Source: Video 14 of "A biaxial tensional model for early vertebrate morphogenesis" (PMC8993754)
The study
The authors build a simple two-dimensional mechanical model of how the early vertebrate body and head take shape, treating embryonic tissue as a soft, viscous material. They compare computer simulations with time-lapse films of living chicken embryos.

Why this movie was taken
It is one of the live-embryo films used in the part of the paper on the neck, and it looks at the ventral side of the anterior embryo, in the territory of the future heart. It is a time-lapse microscopy film, single panel, greyscale, with no fluorescent marker mentioned, taken from underneath (ventral view) at 4X. Head parts can be seen in the background, through the blastodisc tissue. No treatment is mentioned. The species is not named in this movie's caption, but the paper's embryo films are of chicken. The frames carry no clock, scale bar or labels; frame interval, total duration and exact stage are not given. The black areas at the edges are empty image area, not tissue.

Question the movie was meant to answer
How does the tissue on the ventral side of the anterior embryo move and change shape over time, and how does the head behave meanwhile?

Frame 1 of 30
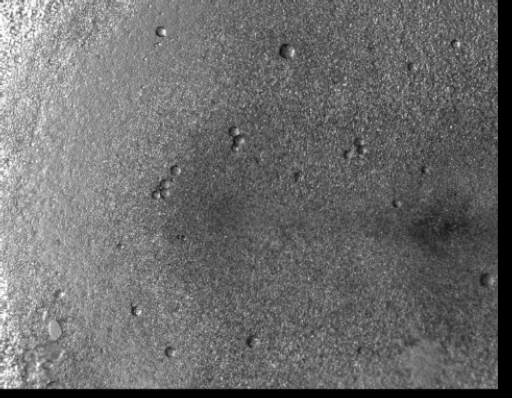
The film looks at the underside of an early embryo, presumably chicken, where the blastodisc is still a thin layered sheet: endoderm nearest the viewer, mesoderm behind it, then the ectoderm that forms the neural plate and head. In chick embryos generally, paired heart-forming mesoderm lies on either side of the midline. The head fold lifts the brain region off the sheet, while the endoderm folds into a foregut pocket whose rim, the anterior intestinal portal, moves tailward and brings the two heart fields together ventrally. The film tests how this ventral tissue flows and bends like a soft viscous material, and whether the head's movement is coupled to it.

At the start, the sheet appears nearly flat. Fine cell-scale grain runs almost unbroken across the field, with no distinct portal rim, heart tube or somites, so the embryo is probably at or before early head folding. Two diffuse dark areas, one central and a stronger one to its side, may be thicker or out-of-focus axial tissue, but a single frame cannot identify them. The scattered round bodies are probably yolk droplets or loose cells on the ventral surface; if they stay attached, they can serve as natural tracers of tissue flow.

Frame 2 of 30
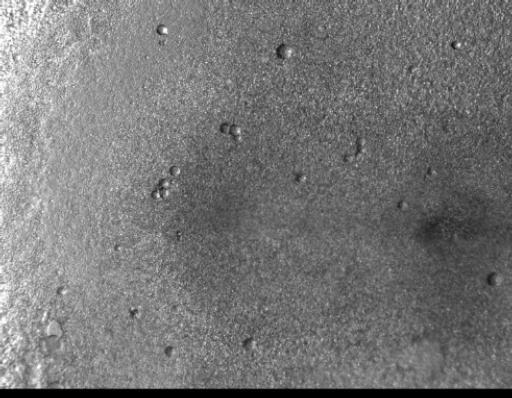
The ventral sheet seems to be stretching slightly along the line joining the two dark areas, probably the body axis. Round bodies near the stronger dark area shift away from the centre of the field, while those on the far side stay nearly still or drift slightly the other way. This spreading persists even if the whole view shifted between frames. It would fit slow viscous extension of the endoderm and attached mesoderm, but one interval cannot establish a steady flow, and convergence across the axis is not evident.

The stronger dark area as a whole moves away from the centre about as far as the bodies beside it, as if deeper axial tissue were being carried with the ventral layer. Its core becomes darkest on the side facing the centre, but this is more likely a change in shading or focus than a movement of tissue. One three-body cluster turns and rearranges, so some bodies are loosely held and imperfect tracers. No fold or portal rim is distinct yet.

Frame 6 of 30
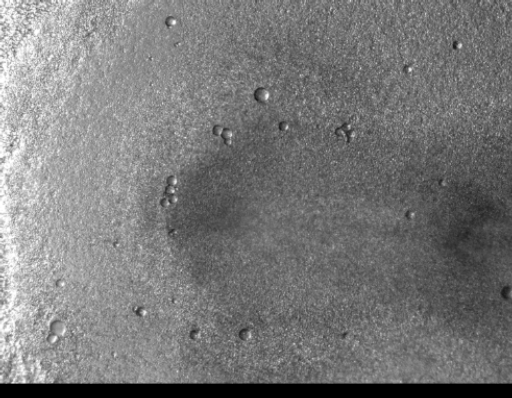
The anterior embryo is probably beginning to raise its head fold while the axis behind it lengthens. The diffuse central dark area gains a curved front edge, bowed away from the other dark area, fitting tissue that is thickening or bending at the front of the neural plate. This would place the head end at the arc.

The axial stretch continues: bodies near the other dark area move farther away from the arc, while those ahead of it barely move lengthwise. That dark area now recedes at least twice as far as the bodies over it, so deeper tissue may be sliding beneath the endoderm. It could be Hensen's node, which regresses tailward as the chick head process forms, but this is a guess.

Convergence now appears near the arc, where several bodies on both sides approach the midline. Others move outward or regroup, and the largest travels unusually far, so some probably roll. No portal rim or heart tube is recognisable.

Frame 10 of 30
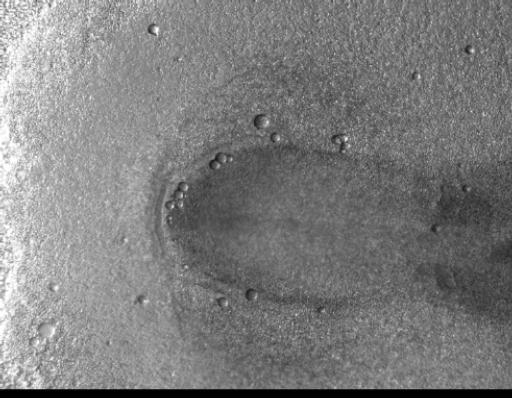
The head fold is now taking shape. The diffuse frontal arc sharpens into a rounded head outline continuous with two lateral edges, and narrow crescents appear just ahead of it, fitting a sheet that is bending. Tissue rising into focus could add to the sharpness. The crescents may foreshadow the foregut pocket, but no portal rim is clear.

Convergence is now strong and two-sided: large bodies flanking the head close their transverse separation by roughly a quarter, whereas bodies along the axis spread much less lengthwise. Narrowing that outpaces lengthening suggests the tissue is also thickening or folding out of plane, though rolling bodies make this approximate.

Farther tailward, the dark area resolves into paired masses beside the midline, probably condensing paraxial mesoderm, perhaps at the first somite boundaries. A separate midline spot keeps receding, so my node guess should apply only to that spot, not the whole dark area. No heart tube is visible.

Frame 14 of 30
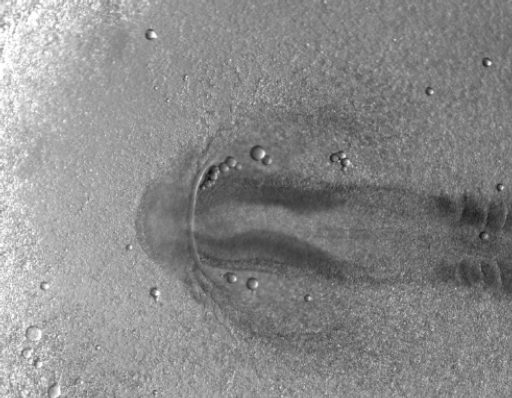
The head fold is now separating the head from the sheet as the endoderm folds into a foregut pocket. The crescent of frame 10 sharpens into a bright transverse rim, almost certainly the anterior intestinal portal, and after a brief pause retreats tailward. A blurred, rounded head tip emerges beyond it, seen through the blastodisc, and advances only slightly. The somites recede about four-fifths as far as the rim, so the pocket lengthens largely because rim and trunk axis move tailward together, away from the head tip, rather than because the rim advances over the axis.

The neural folds are probably rising behind this ventral layer: two dark bands thicken and bend toward the midline, especially from mid-interval, narrowing the pale plate between them.

Large bodies flanking the head again lose about a quarter of their separation, so lateral tissue is still converging. Bodies inside the rim are swept back and crowd together, as if pushed by the moving fold, while wrinkles fan from the rim's corners, suggesting strain there.

Clear clefts now confirm the paired masses as somites. Arcs flanking the rim may include heart-forming mesoderm, but no heart tube is visible.

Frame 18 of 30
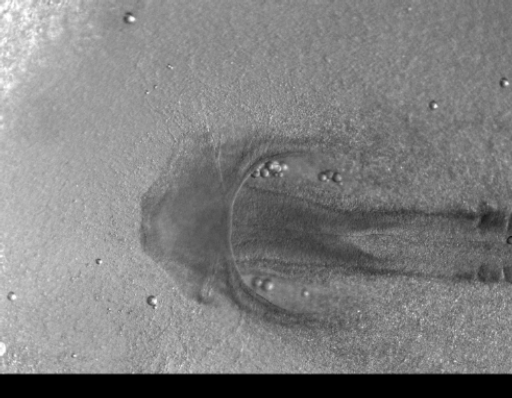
The neural folds are now meeting at the midline. Contact comes early in the interval, a little tailward of the portal rim; the remaining pale gap near the rim then shuts, while the V-shaped opening behind moves tailward. This fits brain-level neural tube closure spreading both ways, although overlap seen from below cannot prove fusion, and axial stretch contributes to the tailward shift.

The foregut pocket keeps deepening: the portal rim retreats while the head tip barely moves. The rim also broadens into a deep arch whose thick, dark arms swing inward, probably endoderm with heart-forming mesoderm, but no heart tube is visible. Bodies just inside the rim are swept tailward toward nearly stationary ones, so ventral tissue there is probably being compressed lengthwise even as the somites recede.

Lateral bodies behind the rim still converge, whereas those ahead of the head move forward and slightly apart. Convergence is therefore regional. The head itself becomes broader and more angular, perhaps as the brain expands.

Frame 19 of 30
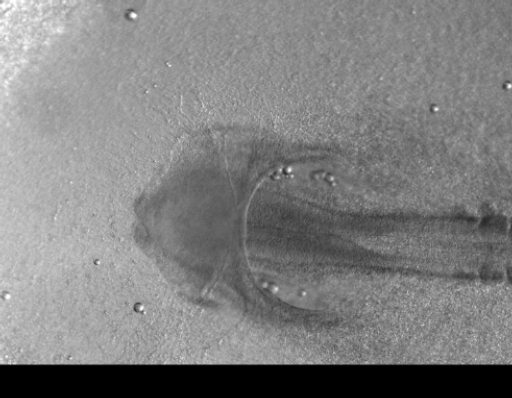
The foregut pocket lengthens from both ends in this interval. The portal rim retreats tailward, while the head tip advances about half as far. The somites stay nearly still along the axis, so this is not whole-embryo drift. Bright wrinkles ahead of the rim lean tailward near the midline while their lateral ends lag, as if the moving fold were dragging a sheet held at its sides. Just inside the rim, swept-back bodies close on their neighbours, and several disappear from the cluster, perhaps overrun by the fold or rolled out of view.

The blunt head tip becomes narrower and notched, with two small lobes. These are probably the most anterior neural folds approaching each other at the future anterior neuropore, although a focus change could contribute. Behind the rim, the V-shaped opening shifts slightly tailward, consistent with continued closure.

Farther back, the head's flanks widen slightly, and a large body beside it moves forward and outward. This fits head growth displacing nearby tissue, though the body may have rolled. No heart tube is visible.

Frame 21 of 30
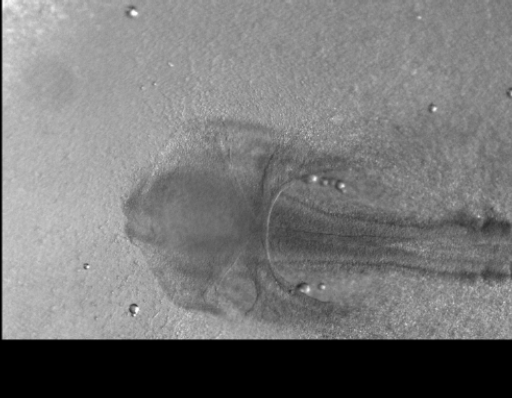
The neural tube keeps closing tailward: the seam between the folds lengthens and sharpens, and the V-shaped opening behind it retreats faster than the portal rim. The somites hardly move along the axis, so axial stretch explains little of this retreat.

The foregut pocket again lengthens from both ends, with the rim retreating about twice as far as the head tip advances. The portal also narrows as its arms swing inward. Bodies inside its corners are swept tailward into slower neighbours, with the upper group also carried inward. Ventral tissue is therefore probably gathering both lengthwise and toward the midline, which in chick generally brings the paired heart fields together.

Just ahead of the rim, paired curved borders sharpen, one enclosing a pale rounded pocket. These may be folds of heart-forming mesoderm or the early pericardial cavity, but no fused or beating tube is visible. The two lobes at the head tip persist, making a focus artefact less likely. Bodies beside the head still drift forward and outward.

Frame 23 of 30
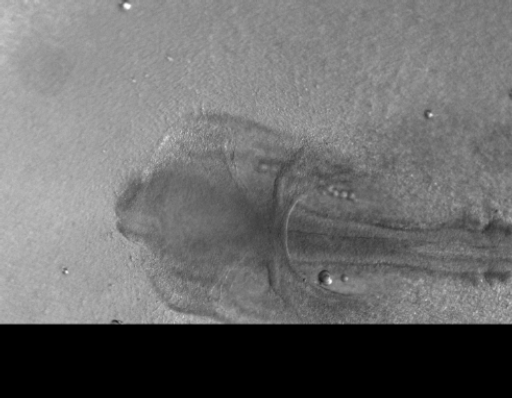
The two sides of the portal are still converging, probably drawing the paired heart-forming mesoderm toward the midline. Bodies inside its opposite corners lose nearly a fifth of their separation while moving tailward, and the arch narrows as its rim retreats about twice as far as the head tip advances. The somites move little, so the pocket itself is lengthening.

Just ahead of the rim, the two curved borders darken and swing closer to the midline, as expected if endoderm and heart mesoderm fold inward together. The pale pocket beside one border blurs, however, so my pericardial reading is less secure. Blurred bodies also show ahead of the rim, close to where the upper cluster lay before the fold reached it, which supports some having been overrun. No fused or beating heart tube is visible.

The head's two front lobes protrude more sharply, and bodies ahead move forward and outward, some farther than the tip itself. The surrounding sheet is therefore flowing too, rather than simply being pushed aside. The tip of the V-shaped neural opening now creeps tailward more slowly than the rim, while the folds beside the remaining gap turn wavy and draw together.

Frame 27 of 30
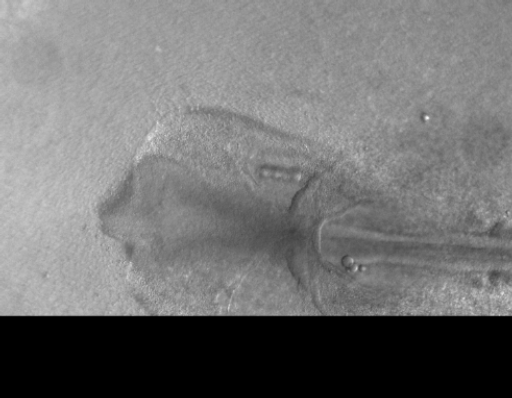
The forebrain is now changing shape while the foregut pocket lengthens beneath it. The two front lobes lose the notch between them and blend into one blunt point, consistent with the anterior neuropore narrowing or closing. Rounded shoulders bulge out just behind, probably the start of the optic vesicles.

The neural tube is probably closing beside and just ahead of the front somites. The pale opening narrows in place into thin, uneven slits and gives way to a continuous dark band, rather than zipping shut from one end. In the chick trunk, wavy folds touch at several points and the gaps close separately (PMC13680966), which this resembles, although a view from below cannot prove fusion.

The portal rim still outpaces the head tip, and its arch narrows sharply as one corner's bodies are carried tailward and inward. At the opposite corner, bodies vanish one after another as the arm folds in. Ahead of the rim, the blurred bodies sharpen into a row that barely moves as the rim recedes, suggesting that the fold passed them.

The dark curved borders now converge on the midline, and the strip between them and the rim widens. Heart-forming mesoderm may be meeting there, but no tube or beating is visible.

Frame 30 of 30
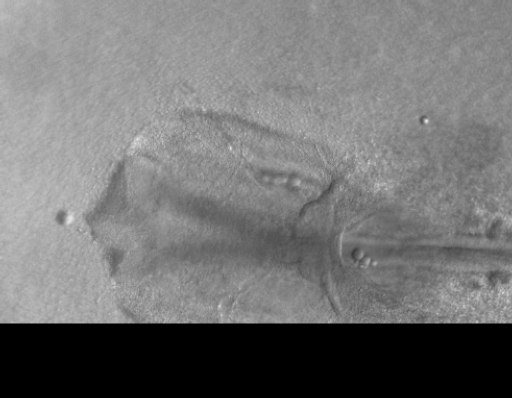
The foregut pocket keeps lengthening from both ends to the close of the film. The portal rim retreats about one and a half times as far as the head tip advances, while the somites barely move. The remaining bodies inside the rim are carried tailward and toward the midline more slowly than the rim, so the fold gains on them. The row ahead stays almost fixed lengthwise, as expected if the fold has passed it.

The strip ahead of the rim widens again, and its dark front borders become kinked and lobed. This is probably where heart-forming mesoderm gathers as the two sides join beneath the foregut, but no definite tube or beating is visible.

The forebrain broadens: its shoulders spread and the dark areas between them and the blunt tip enlarge, fitting optic vesicle growth. A newly seen round body sweeps rapidly along the head's front, too fast for the surrounding sheet, so it is probably loose and does not report tissue flow.

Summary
The embryo, presumably chicken, turns a flat layered sheet into a head and foregut by folding, convergence and lengthening along the axis. No clock is shown, so times are frame numbers.

- Frames 1–6: The sheet is almost flat, then stretches slightly along the axis as a frontal arc appears.
- Frame 10: A rounded head outline forms behind narrow crescents while tissue on both sides converges. Paired masses beside the midline are later confirmed as somites.
- Frames 10–18: The portal rim sharpens and retreats as the head projects beyond it. The somites recede too, at first almost as far as the rim, then about half as far. The neural folds meet at the midline.
- Frames 18–30: The distance from rim to head tip nearly triples. The rim retreats about twice as far as the head advances, while the somites stay nearly still. The portal narrows to little more than half its width by frame 27 as its arms swing inward, probably bringing the heart-forming mesoderm together.
- Frames 23–30: The neural opening near the front somites narrows in place and disappears. The notched head tip becomes a blunt point, and its shoulders spread, probably as optic vesicles.

No definite heart tube or beating is visible.

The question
The movie partly answers it. Ventral tissue first converges on the head from both sides (frames 1–14). It folds into a crescent whose rim retreats tailward and narrows (frames 10–30), with tissue inside the rim crowding tailward and inward. Until frame 18 the head stays nearly in place while rim and somites both move tailward. Then the rim advances over an almost stationary axis and the head moves the opposite way while its front broadens, so the foregut pocket lengthens from both ends (frames 18, 23 and 30).

The authors' caption reads the rim as a cardiac purse-string that constricts, pulls on the head and flexes it ventrally. The narrowing arch and strained wrinkles fit a contracting ring, and in other chick work contraction of the portal endoderm helps bring the heart fields to the midline (PMC5715676). Tension is not measured here, and a downward bend of the head cannot be read from this view; the authors' profile film of head flexure (Video 15) does show one. One unperturbed film cannot show which tissue drives the other. Deep folding, cell identity and true speeds also remain unresolved, and the scattered bodies are imperfect tracers because some roll.

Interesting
1. The fold overtakes surface bodies. Bodies inside the portal vanish, and a blurred row appears ahead of the rim (frame 23) and barely moves lengthwise by frame 30. The rim may advance by recruiting new endoderm and trap these bodies in the foregut. I am moderately sure. Dye-labelled endoderm and optical sections would distinguish recruitment from sliding.

2. Flow differs by region. After frame 14, bodies behind the rim converge, while those ahead of the head move forward and outward. The sheet may have a boundary between opposing flows, perhaps fed by head growth. I am moderately sure of the pattern but unsure of its cause. Dense cell tracking, with cuts or local block of contractility, would test it.

3. The presumed heart borders kink. Smooth curved borders at frame 23 become lobed and unequal by frame 30. The mesoderm may be buckling, or the two sides may be developing unequally, but tilt is an alternative. My confidence is low. Heart-marker staining, three-dimensional imaging and more embryos would test this.

